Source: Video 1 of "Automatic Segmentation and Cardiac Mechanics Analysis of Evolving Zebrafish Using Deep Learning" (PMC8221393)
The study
The authors image beating hearts of living, anaesthetised tg(cmlc2:gfp) zebrafish embryos (labelled myocardium), 2 to 5 days postfertilization, by light-sheet microscopy. They synchronise the slices into a 4D heartbeat and train a U-net on hand-drawn masks to segment the inner space of the heart.

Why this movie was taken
It is cited with the 3D reconstructions used to compare U-net and manual segmentation at the diastolic and systolic stages. Single panel: a computer-rendered red surface of the segmented intracardiac volume (atrium plus ventricle, not labelled in the frames), not raw fluorescence. The file has no descriptive caption; whether this surface is the manual or the U-net version is not stated, and the age is probably 4 days but unconfirmed. Scale bar 30 µm. 22 frames; the printed clock runs from 0 to 21 s, probably a nominal frame count rather than true heartbeat time.

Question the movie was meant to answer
What shape does the segmented inner volume of the heart have, and how does it change as the heart beats?

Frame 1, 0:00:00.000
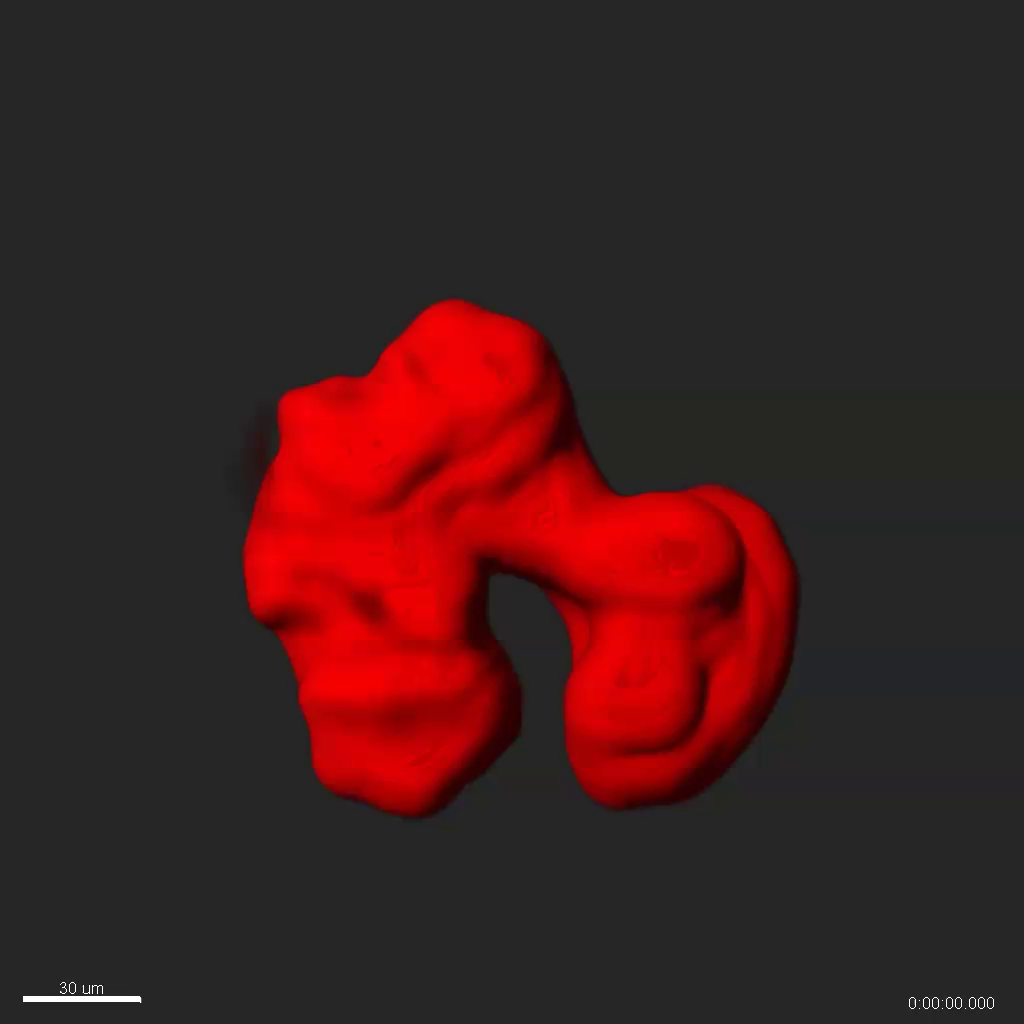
The embryonic zebrafish heart is a two-chambered pump. Blood enters a thin-walled atrium, crosses the atrioventricular canal into a thicker-walled ventricle, and leaves through the outflow tract. A wave of excitation normally sweeps from atrium to ventricle, slowing at the canal, so the atrium empties and tops up the ventricle before the ventricle contracts. The cmlc2:gfp reporter labels only cardiomyocytes, so this surface is the space inside their walls, a cast of the lumen that also takes in unlabelled endocardium and cardiac jelly; jelly persists in the atrium for at least six days (PMC5477525). The movie asks how that space changes shape as the walls contract and relax.

Here the lumen forms two lobes joined by a narrower bridge, probably the atrioventricular canal, with a deep cleft between them that fits a looped heart. The larger lobe, about 130 µm long, is lumpy and ridged; the smaller is smoother, with rounded bulges and a curved outer fold. The smaller is more likely the ventricle. Trabeculae, muscle ridges that groove the lumen, form mainly in the ventricle, first along its outer curvature from about 60 hours (PMC5477525), which is where the fold lies. A companion movie also renders a chamber of this shape alone, with one stump at the bridge position and another, at some phases, where an outlet could be. The larger lobe would then be a well-filled atrium, lumpy from wall folds or segmentation roughness. One frame cannot fix the phase of the beat.

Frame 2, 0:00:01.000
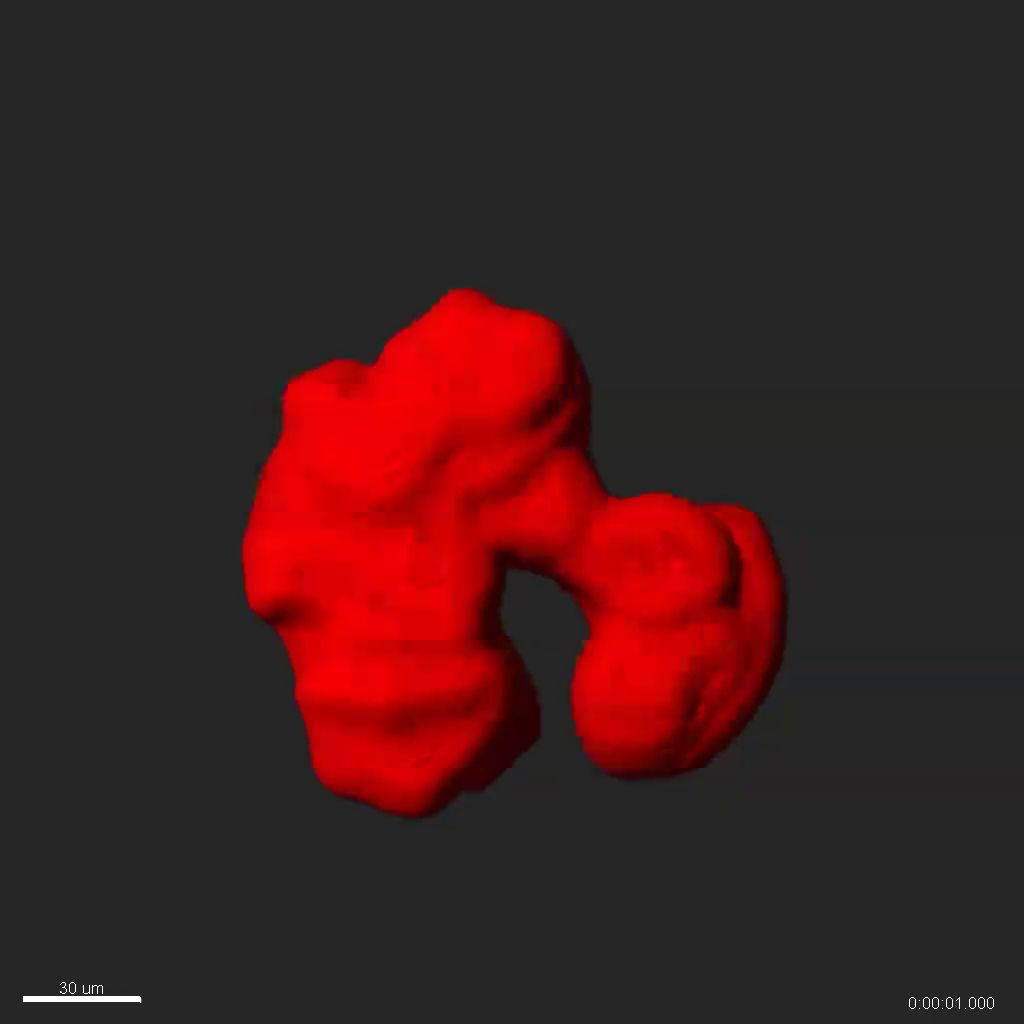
The probable ventricle is contracting while the probable atrium refills. The ventricular lumen shortens by about 8 µm: its free end draws up, the outer fold thins and moves inward 3-4 µm, and the rim below its lower bulge is lost, so its outline shrinks by about a fifth. Shortening cardiomyocytes are probably squeezing it, with blood leaving through an outflow tract that is not visible here. Meanwhile the atrial lumen swells by about 5 µm at the shoulder above the bridge and on the side facing the cleft, presumably with venous blood. Its opposite wall barely moves, so the gain is uneven.

The bridge stays continuous but narrows from about 30 to 25 µm. That suits a canal closing during ejection, but the shrinking ventricle may simply be drawing the bridge in with it. Valve leaflets are endocardial and unlabelled, so this surface cannot show whether the canal is open or which way blood flows. A small atrium emptying into a large ventricle would give the same reciprocal change, so chamber identity rests on shape for now. These are changes in outline, not measured volumes.

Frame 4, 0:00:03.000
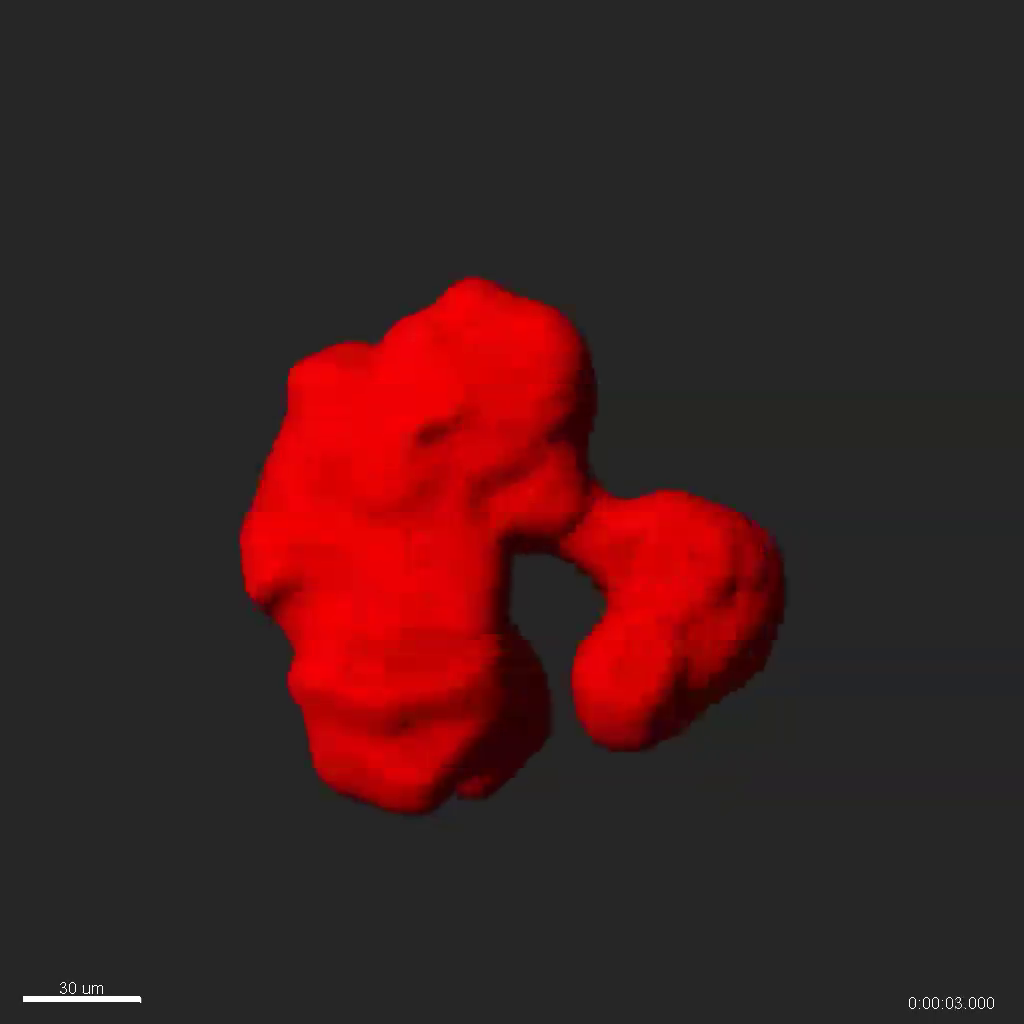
The probable ventricle keeps emptying while the atrium keeps filling, so this is a sustained phase of the beat. The ventricular free end draws up about another 6 µm, its wall next to the bridge moves in about 3 µm, and its lower outer flank draws in most, by 10-15 µm, as shortening cardiomyocytes would produce. Its outline loses another fifth. The atrial lumen expands by roughly 3 µm at its top and a little along the cleft, while its opposite wall stays nearly fixed.

The neck between the chambers narrows to about four-fifths of its former width, from about 25 to 20 µm, and a sharp notch forms on the ventricle's side. Narrowing during emptying fits a ventricle ejecting with the atrioventricular canal closed, but an emptying ventricle could also draw in the neck of its own lumen. Late atrial contraction could narrow a canal too, and the surface shows neither valve nor flow.

The ventricle's two bulges and outer fold merge into one bean-shaped lumen, perhaps as the contracting wall closes the recess between them. The fold's gap fills abruptly, so its loss may be partly segmentation.

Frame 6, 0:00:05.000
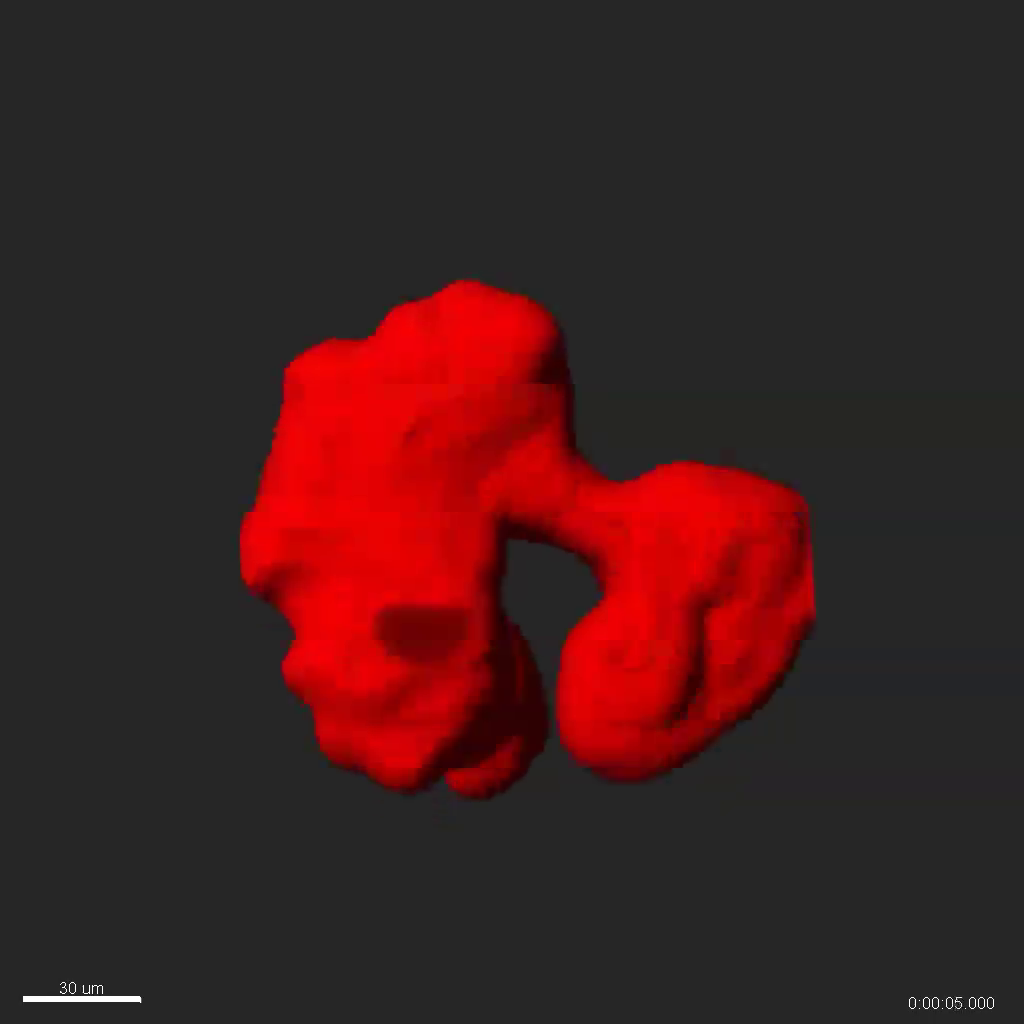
The beat has reversed: the probable ventricle now refills as the probable atrium starts to empty. The ventricular lumen pushes out about 7-8 µm at its free end and top and about 9 µm at its outer side, probably as its cardiomyocytes relax. Its outline grows by about half, while the atrial outline shrinks by only about 5%. The atrial lumen draws in about 6 µm at its shoulder above the bridge and at its lower end, but its top and outer wall stay nearly fixed. Early ventricular filling may therefore owe more to ventricular relaxation than to a strong atrial squeeze, with venous blood passing through the atrium as it drains; atrial change in depth would be hidden.

The notch at the neck smooths into a funnel, but the neck stays about 20 µm wide although blood should now be entering the ventricle. Neck width is therefore a poor guide to whether the valve is open.

The ventricle's deep groove and outer fold return as it fills, so their earlier loss was probably at least partly real collapse. Trabecular ridges could produce them. Its straight outer edge and the atrium's angular pit look like segmentation artefacts or clipping, making local wall motion there unreliable.

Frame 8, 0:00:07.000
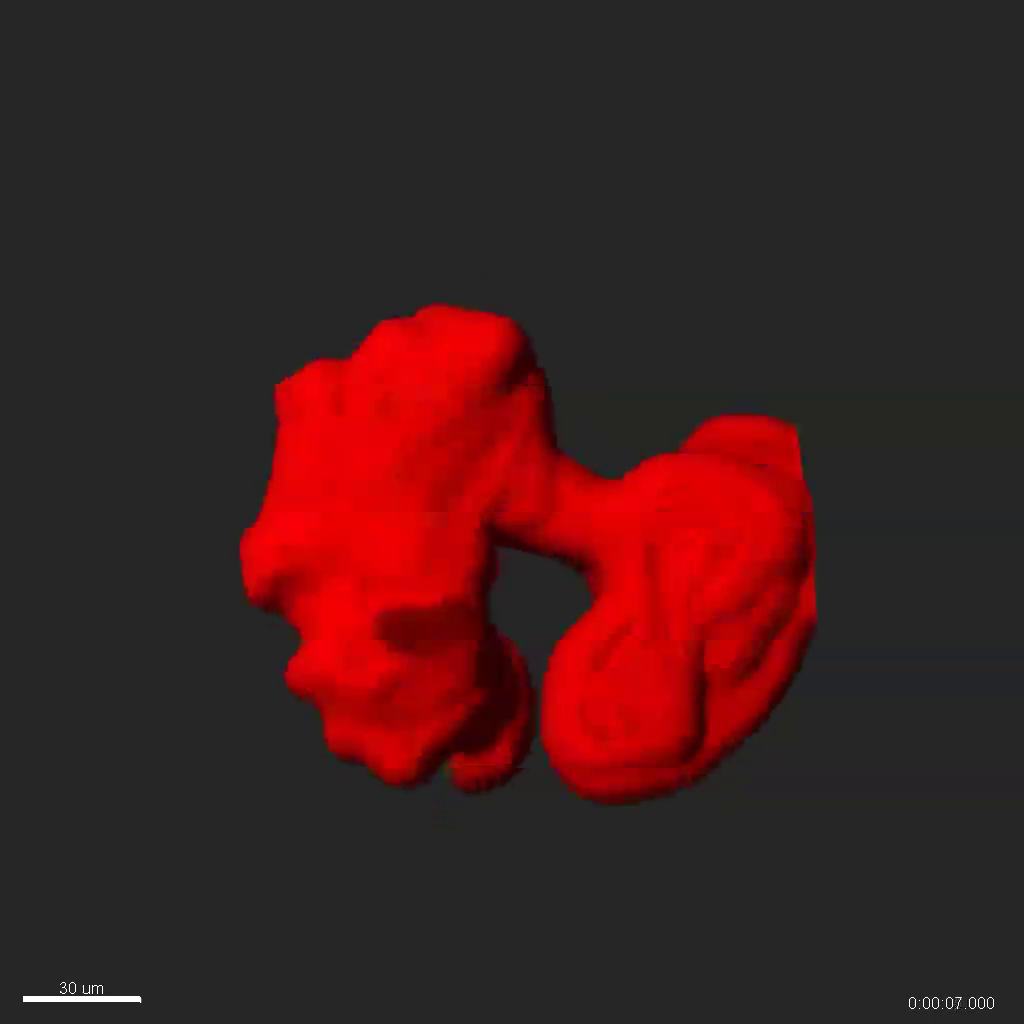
The probable atrium is emptying into the probable ventricle, by draining, contracting or both. The atrial lumen's top, still until now, draws in about 6 µm and its shoulder about 5-6 µm, while its outer wall stays nearly fixed. Recruitment of the top suggests the atrial wall is now squeezing more broadly. The ventricular lumen extends about 6 µm at its free end and 4 µm toward the cleft. Its outer edge does not advance, but that edge is straight, probably where the imaged or segmented volume stops. The bridge widens only slightly, by about 2 µm, which is compatible with an open atrioventricular canal but does not show one.

As the ventricle fills, its grooves multiply and sharpen, as expected if blood spreads between trabeculae. The atrial lumen grows more jagged as it empties, probably because its wall puckers. Both support the smaller lobe as ventricle.

A new lobe rises about 10 µm behind the ventricle's top, absent one step earlier. It could be the base of the outflow tract or a ventricular recess filling. Its abrupt arrival and straight-cut side suggest that the edge of the imaged volume shapes it. A companion movie of a similar chamber shows a stub in the same place during filling in three successive beats, so a real structure is likely.

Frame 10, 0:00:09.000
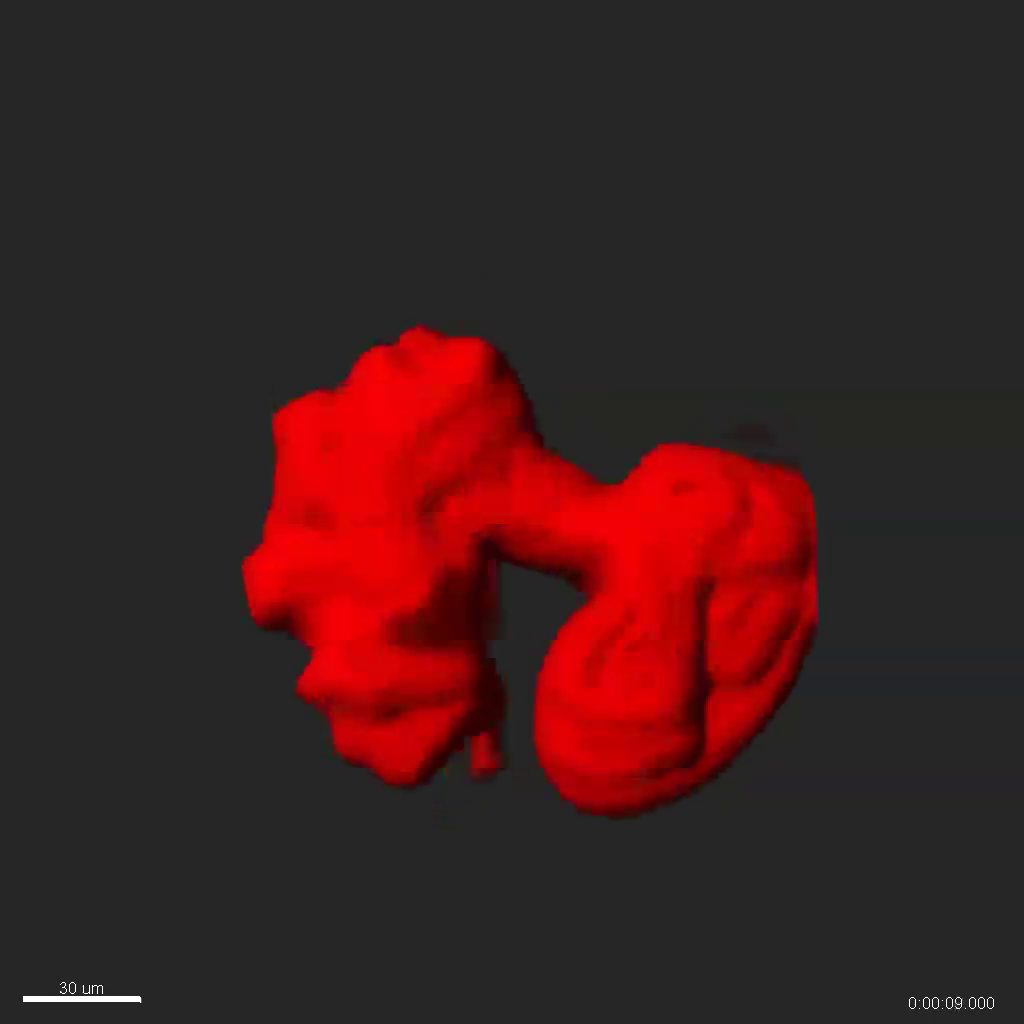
The probable atrium keeps emptying, while the probable ventricle's visible outline almost stops growing. Atrial contraction would explain the atrial lumen's loss of about 6 µm at both its top and its bridge-side shoulder. Its rear lobe beside the cleft shrinks step by step to a thin stub. The outer wall and lower tip hardly move, so the emptying is uneven. The ventricular lumen gains only about 3-4 µm at its free end and 2 µm toward the cleft, roughly half its earlier advance. It need not be near its end-diastolic size: its outer edge stays at the straight boundary where the volume seems to stop, and growth in depth would be hidden.

The bridge widens slightly, from about 23 to 25 µm, which is compatible with an open atrioventricular canal. The furrow between the ventricle's inner and outer parts deepens as it fills, as trabeculae projecting into the blood could produce.

The lobe behind the ventricle's top shrinks and then disappears while that chamber fills, so a simple recess filling with blood fits poorly. The base of the outflow tract, moving or narrowing out of view, remains plausible, with unstable segmentation at the volume's edge as the alternative.

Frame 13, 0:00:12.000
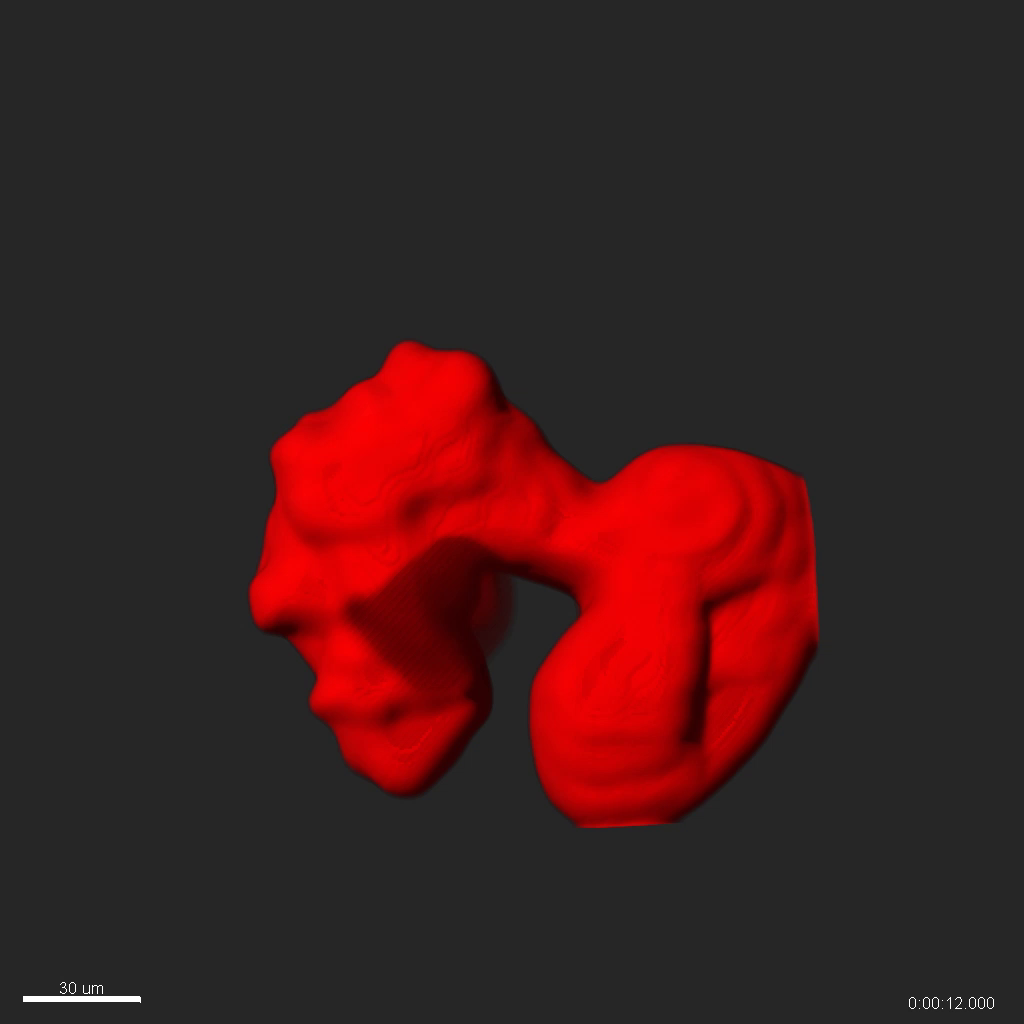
The probable atrium is in the last part of its contraction, and the probable ventricle is approaching full. The atrial lumen still empties, though more slowly at its top, which sinks about 4 µm over three steps. The shoulder above the bridge draws in about 6 µm and the opposite upper corner drops about 7 µm, so the upper wall now takes part more broadly. The rear stub disappears. The lower tip shifts down about 2 µm, so part of this may be tilting or displacement rather than squeezing.

The ventricular lumen gains only 2-3 µm at its free end, but that end becomes cut flat, like its outer side, probably where the imaged or segmented volume stops. Its apparent slowing, and its end-diastolic size, may therefore be underestimated.

The bridge broadens from about 25 to 28 µm, mostly in the last step, as the atrium nears its smallest size. Blood driven through an open canal could distend it, although the filling ventricle may also stretch it. Grooves in the ventricle's outer part merge, so filling does not go on sharpening them; spreading blood may join intertrabecular spaces. The atrium's widening pit has flat faces that suggest clipping.

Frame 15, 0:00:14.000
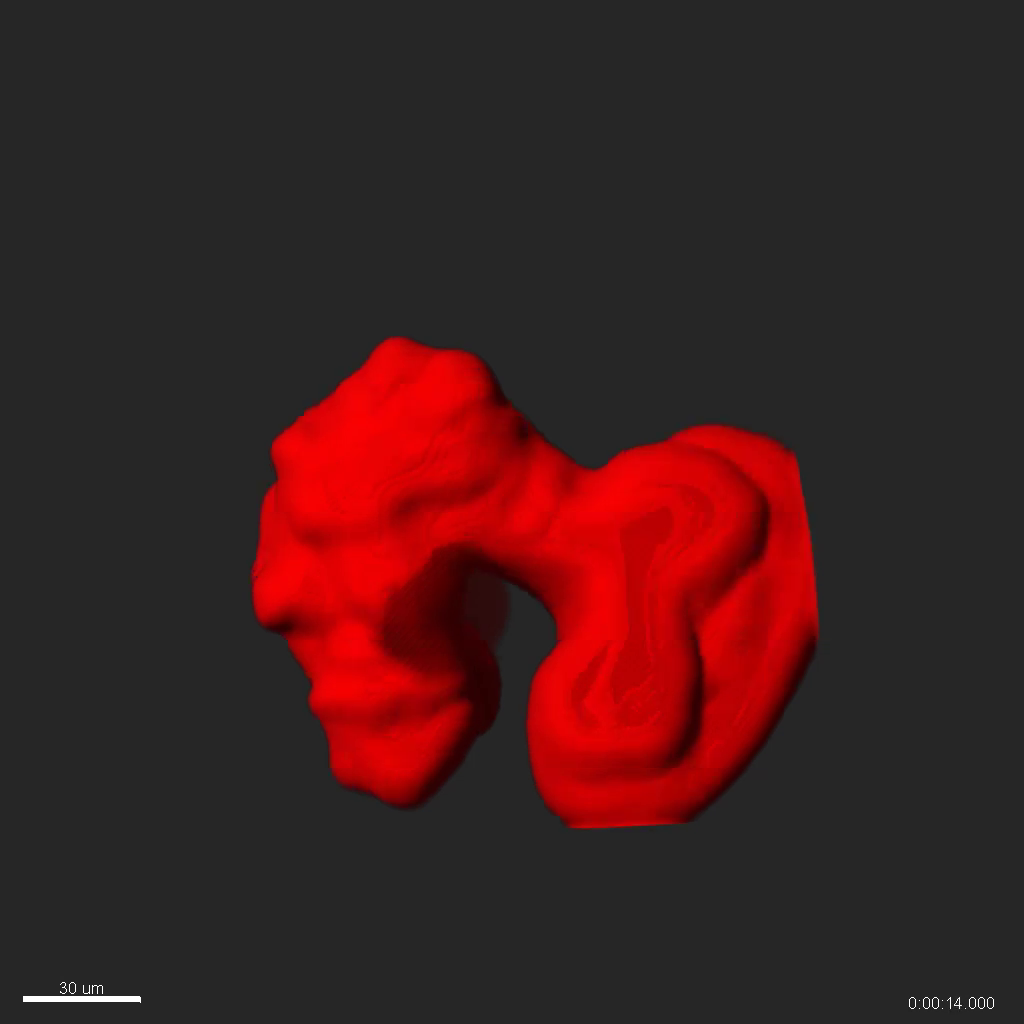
The heart appears to be at the turnaround between atrial emptying and refilling, with the probable ventricle at or near its fullest. The likely atrium stops shrinking: its top rises about 1 µm, its lower tip moves down about 3 µm and its cleft-side rear bulge swells about 2 µm. Its cardiomyocytes are probably starting to relax and let venous blood in, though motion of the whole heart could contribute.

The ventricle does not yet contract. Its outline still grows by about a tenth, and its clipped free end widens from roughly 25 to 31 µm, as expected if the chamber still expands beyond the segmented volume. The bridge widens by about 6 µm, to 34 µm. Nothing suggests the canal has closed; the last atrial push into a full ventricle could be distending it. A dark, flat-floored recess spreads across the ventricle's front face; it could be an infolding wall, but probably marks clipping there too.

Behind the ventricle's top a crest appears and rises about 5 µm in steps. It lies where the earlier lobe stood, but it is broad and continuous with the outer fold. A ventricular recess filling to its limit fits this well, and the base of the outflow tract is also possible.

